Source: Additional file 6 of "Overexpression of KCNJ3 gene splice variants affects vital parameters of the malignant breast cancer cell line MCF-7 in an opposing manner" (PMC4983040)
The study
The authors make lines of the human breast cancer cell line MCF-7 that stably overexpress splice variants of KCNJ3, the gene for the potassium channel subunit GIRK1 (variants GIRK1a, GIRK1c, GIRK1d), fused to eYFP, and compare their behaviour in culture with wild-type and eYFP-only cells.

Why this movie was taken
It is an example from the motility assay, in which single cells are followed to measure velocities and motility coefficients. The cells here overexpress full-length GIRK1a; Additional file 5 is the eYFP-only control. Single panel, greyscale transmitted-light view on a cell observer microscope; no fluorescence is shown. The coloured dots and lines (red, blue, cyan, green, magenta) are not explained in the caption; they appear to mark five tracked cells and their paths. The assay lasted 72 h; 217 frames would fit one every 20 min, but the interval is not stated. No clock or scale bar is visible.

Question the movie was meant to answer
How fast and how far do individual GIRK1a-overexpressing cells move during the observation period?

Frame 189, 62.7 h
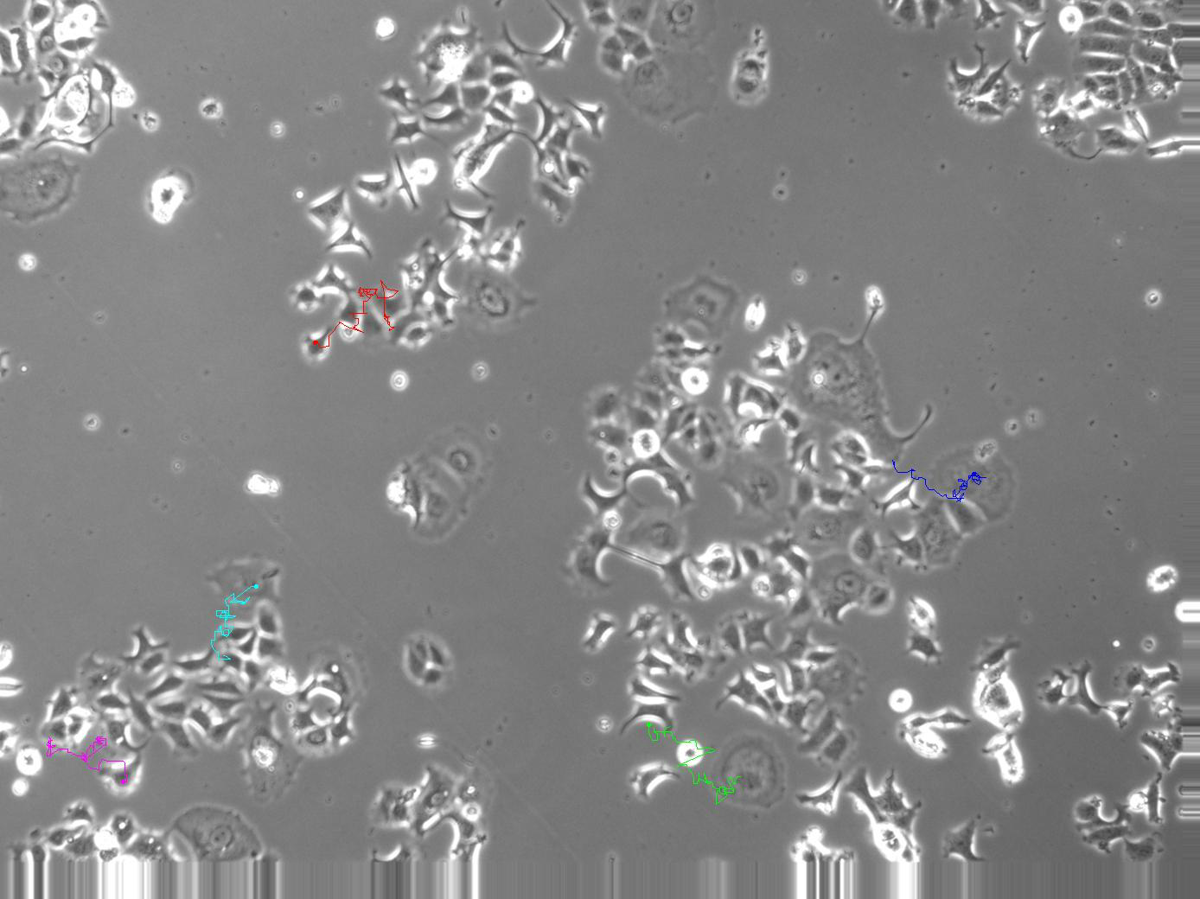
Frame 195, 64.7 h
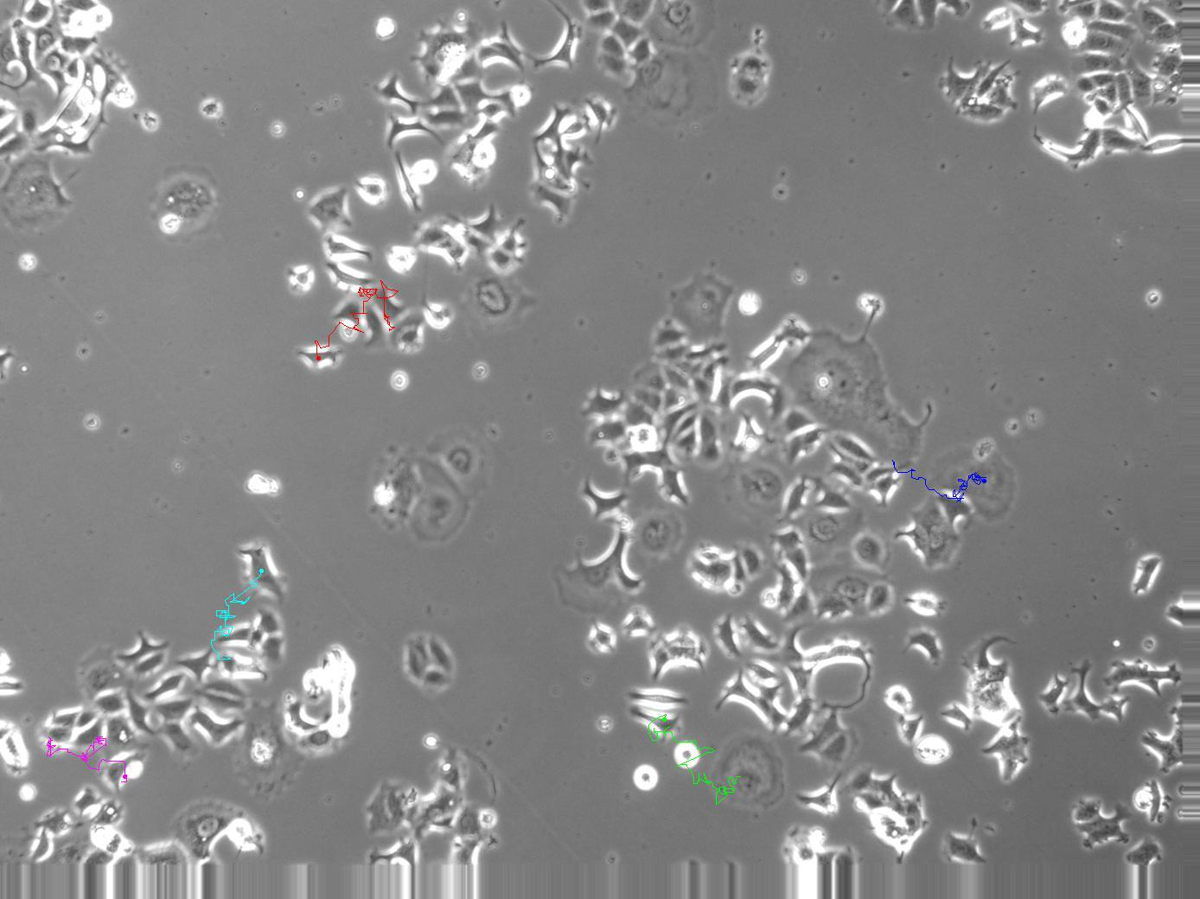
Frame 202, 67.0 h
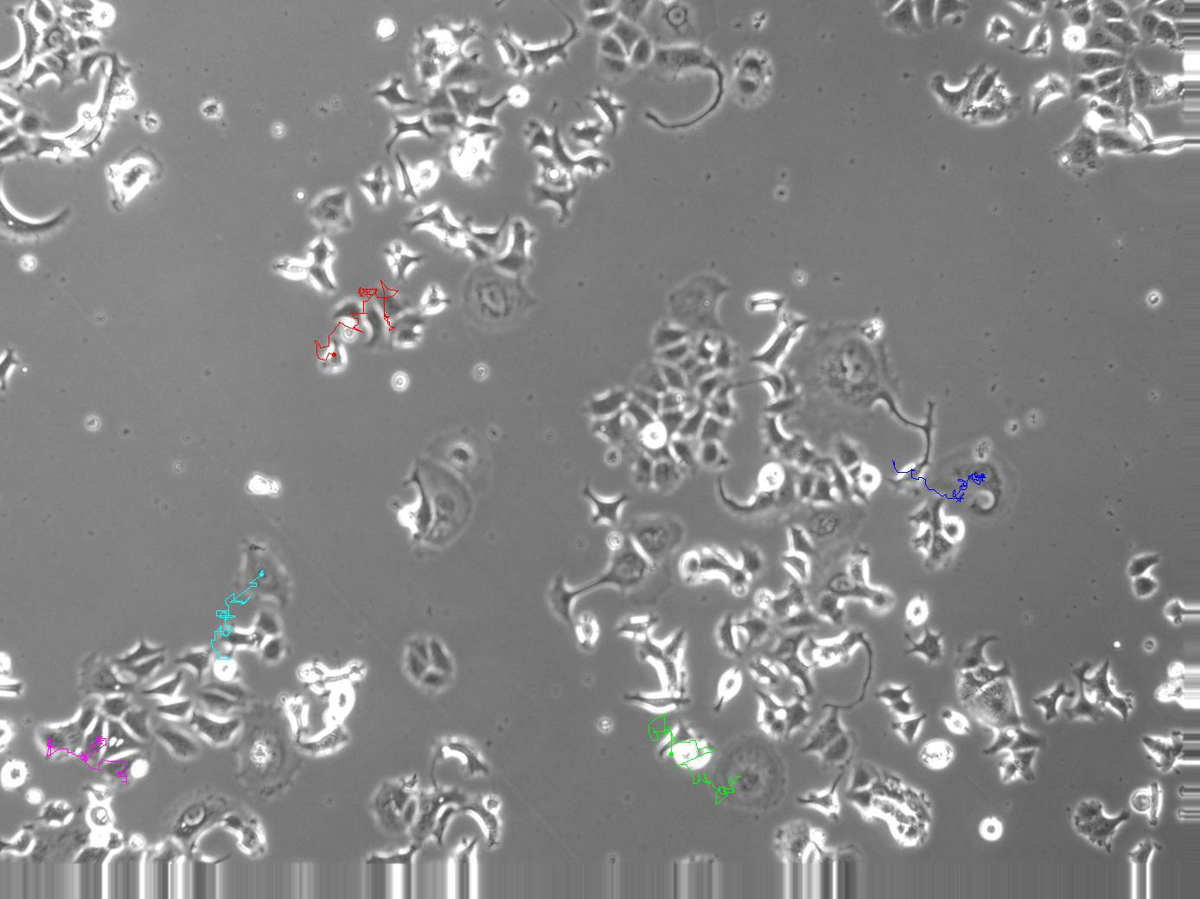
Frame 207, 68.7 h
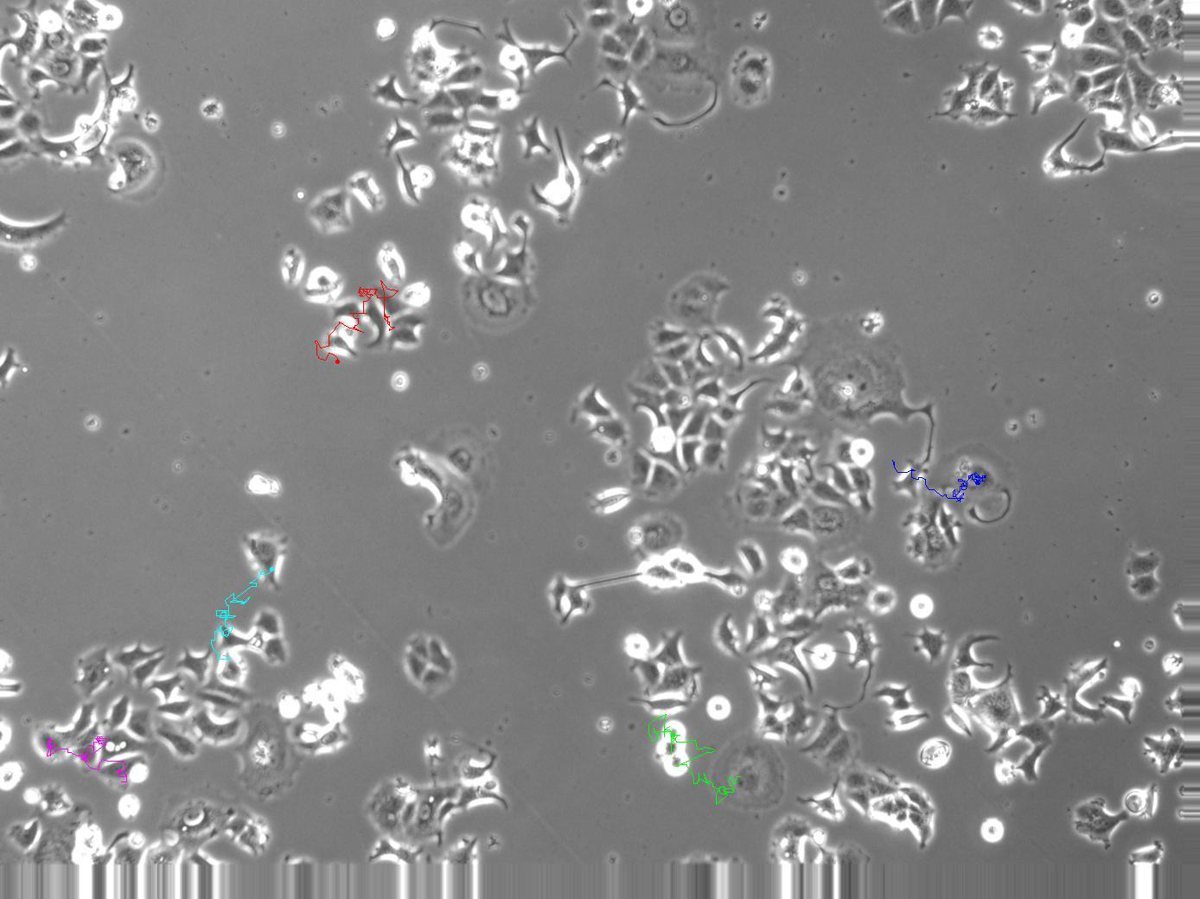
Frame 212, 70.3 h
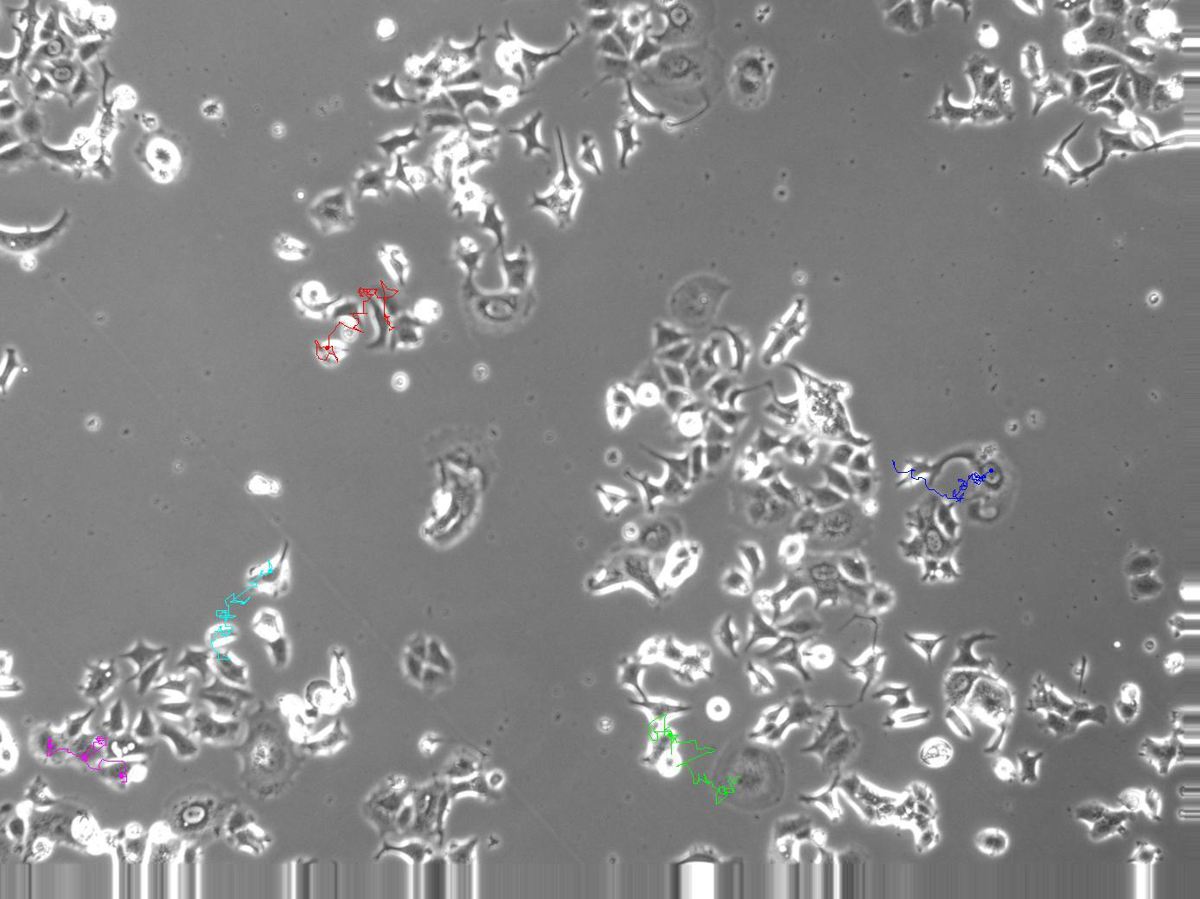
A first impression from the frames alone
Collapsing flat cells leave a thin, outward-curved thread that seems to trace their former edge. Seen: in the lower part of the largest island a small crescent-edged hole at 63.7 h becomes a large clear space by 64.7 h. A thin, continuous thread bounds it on the outside and persists, still curved, to about 70 h. Similar curved threads appear at two other places in the same hours. Established: ordinary retraction fibres are usually straight and point from body to anchor, and a free thread under tension straightens. Inference: a thread that stays bowed outward must be stuck along its length or be a surviving peripheral rim. The cell would then hollow from inside, as in the transcellular holes known from endothelial cells with weakened contractility, rather than peel in from its edge. The notes describe these as tethers outlasting retraction, which does not explain the outward curve.

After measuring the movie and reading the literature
Collapsing flat cells often leave an outer rim
In four of five collapses examined, a very flat MCF-7 cell let go of the dish from one side and left a thin curved rim on or near its old outline for hours; two of these four were in control cells without the added channel.

Attachment, tension and cause are untested here: nothing is labelled and frames are 20 min apart. What follows is what is seen.

All three threads exist. At the top of the field a large, almost invisible cell opens at its left margin beside a small colony at frames 195-196. A bright concave edge sweeps right, moving 22, 13, 14, 5.5 and 2.5 px per frame, and stops at 201. It leaves a thin dark curve near the former outline that holds for over an hour, creeps inward, and curls up from 212. The large-island thread stays within about 4 px for frames 194-210, roughly 5 h. The hook beside the tracked cell differs: a fainter outline remains outside it, so it borders an opening within the lamella's extent, which later refills. The eYFP control shows the full sequence twice, at frames 145-158 and 200-217, apparently in one cell.

So 4 of 5 selected events leave a bowed rim on or near the old outline; two of the four are in eYFP cells, so GIRK1a is not required. A sixth retraction left straight tethers, so this is not universal, and no census was made. The thread lies up to 6-9 px outside the earlier visible inner margin in two events, so the match is approximate.

The first reader's idea splits in two. That the thread is a surviving margin held to the dish is plausible: it is stationary while curved and continuous with the regathering body. One of five becomes straight pieces with corners, and in two of five a freed end curls, which fits a few anchor points under tension. Against attachment along its whole length, one eYFP thread shifts by about 7-8 px and back.

That cells hollow from inside is shown in 0 of 5. Two clearly open at an edge, two on the neighbour side, and one, at a three-cell corner, is undecided.

The wound movies opened, eYFP and GIRK1a, contain similar crescents, uncounted. The source paper's two figures of this assay and its supplement do not show it. The nearest paper opened describes retraction fibres left on an active retracting cell's footprint (PMC10165398); concave arcs (PMC8391736) and hole sealing (PMC8185649) are also known. What is left is a one-sided, spontaneous version with a bowed far rim: a new case of a known kind, of modest interest. Imaging every 1-2 min with membrane, actin and paxillin labels would settle the rest.

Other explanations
1. Hole opening inside the cell (TEM-like, the first reader's mechanism): 0 of 5 shown; excluded in the 2 with a clear edge start, unlikely in 2 neighbour-side starts, undecided in 1 (site 1, near a three-cell corner, enclosed). The test needed, 1-2 min membrane imaging, cannot be run. About 10-15% for site 1, about 5% in general. 2. Ordinary straight retraction fibres: against, threads are bowed and run along the edge; for, one becomes straight segments, freed ends curl, and the sixth retraction left straight tethers, so rims and fibres are probably one continuum. 3. Thread belongs to a separate thin neighbour: against at site 3 and eYFP event 2, where the arc thins into a thread continuous with the nucleated body; possible along the lower side of site 1; about 5%. 4. Phase halo or overlay artefact: against, dark lines outlast the bright arc by hours and carry no coloured overlay; under 2%. 5. GIRK1a effect: not supported, 2 of 5 events are in eYFP cells; rates not compared.

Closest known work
Nearest opened: PMC10165398, partial loss of adhesion makes interphase cells retract actively and leave retraction fibres on the footprint (tips fixed in mitosis, slipping after Accutase). Same: retracting cell leaves attached threads. Left as new: spontaneous, one-sided collapse leaving a bowed rim along the far margin, in 4 of 5 events. PMC8391736 (opened): concave actin arcs between anchored ends, mainly on micropatterns and in gels; cites Zand & Albrecht-Buehler 1989 and Labouesse 2015 (not opened). Same: smooth concave edge. Differs: no sweep across the cell leaving the far rim. PMC8185649 (opened): endothelial transcellular holes and sealing. Same: rounded cleared area that can refill (site 2). Differs: those open inside the cell. Abstract openings only: PMC5490010 (actomyosin cable around such holes), PMC7614879 (retraction fibres as memory of interphase shape), PMC5988567 (adhesions dismantle at cell contact). Ten searches returned no description of this in MCF-7, but older cell-motility work is poorly covered.

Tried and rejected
Automatic dark-ridge skeletons were clean at site 3 and eYFP event 2 but tangled elsewhere; replaced by guided tracing and line profiles. Local drift estimates in the eYFP movie failed because windows held moving cells, and whole-frame estimates of up to 4.6 px there were not resolved, although the eYFP event 2 thread stays at 87.5-89 px in nearly all late frames. The 'blank' profile crossed cells and is no control. The first crop for site 1 missed it. Counter-evidence kept: site 2 rim lies inside a fainter outline; eYFP event 1 thread moves about 7-8 px; straight tethers in frames 121-143. No census and no rate comparison between lines.

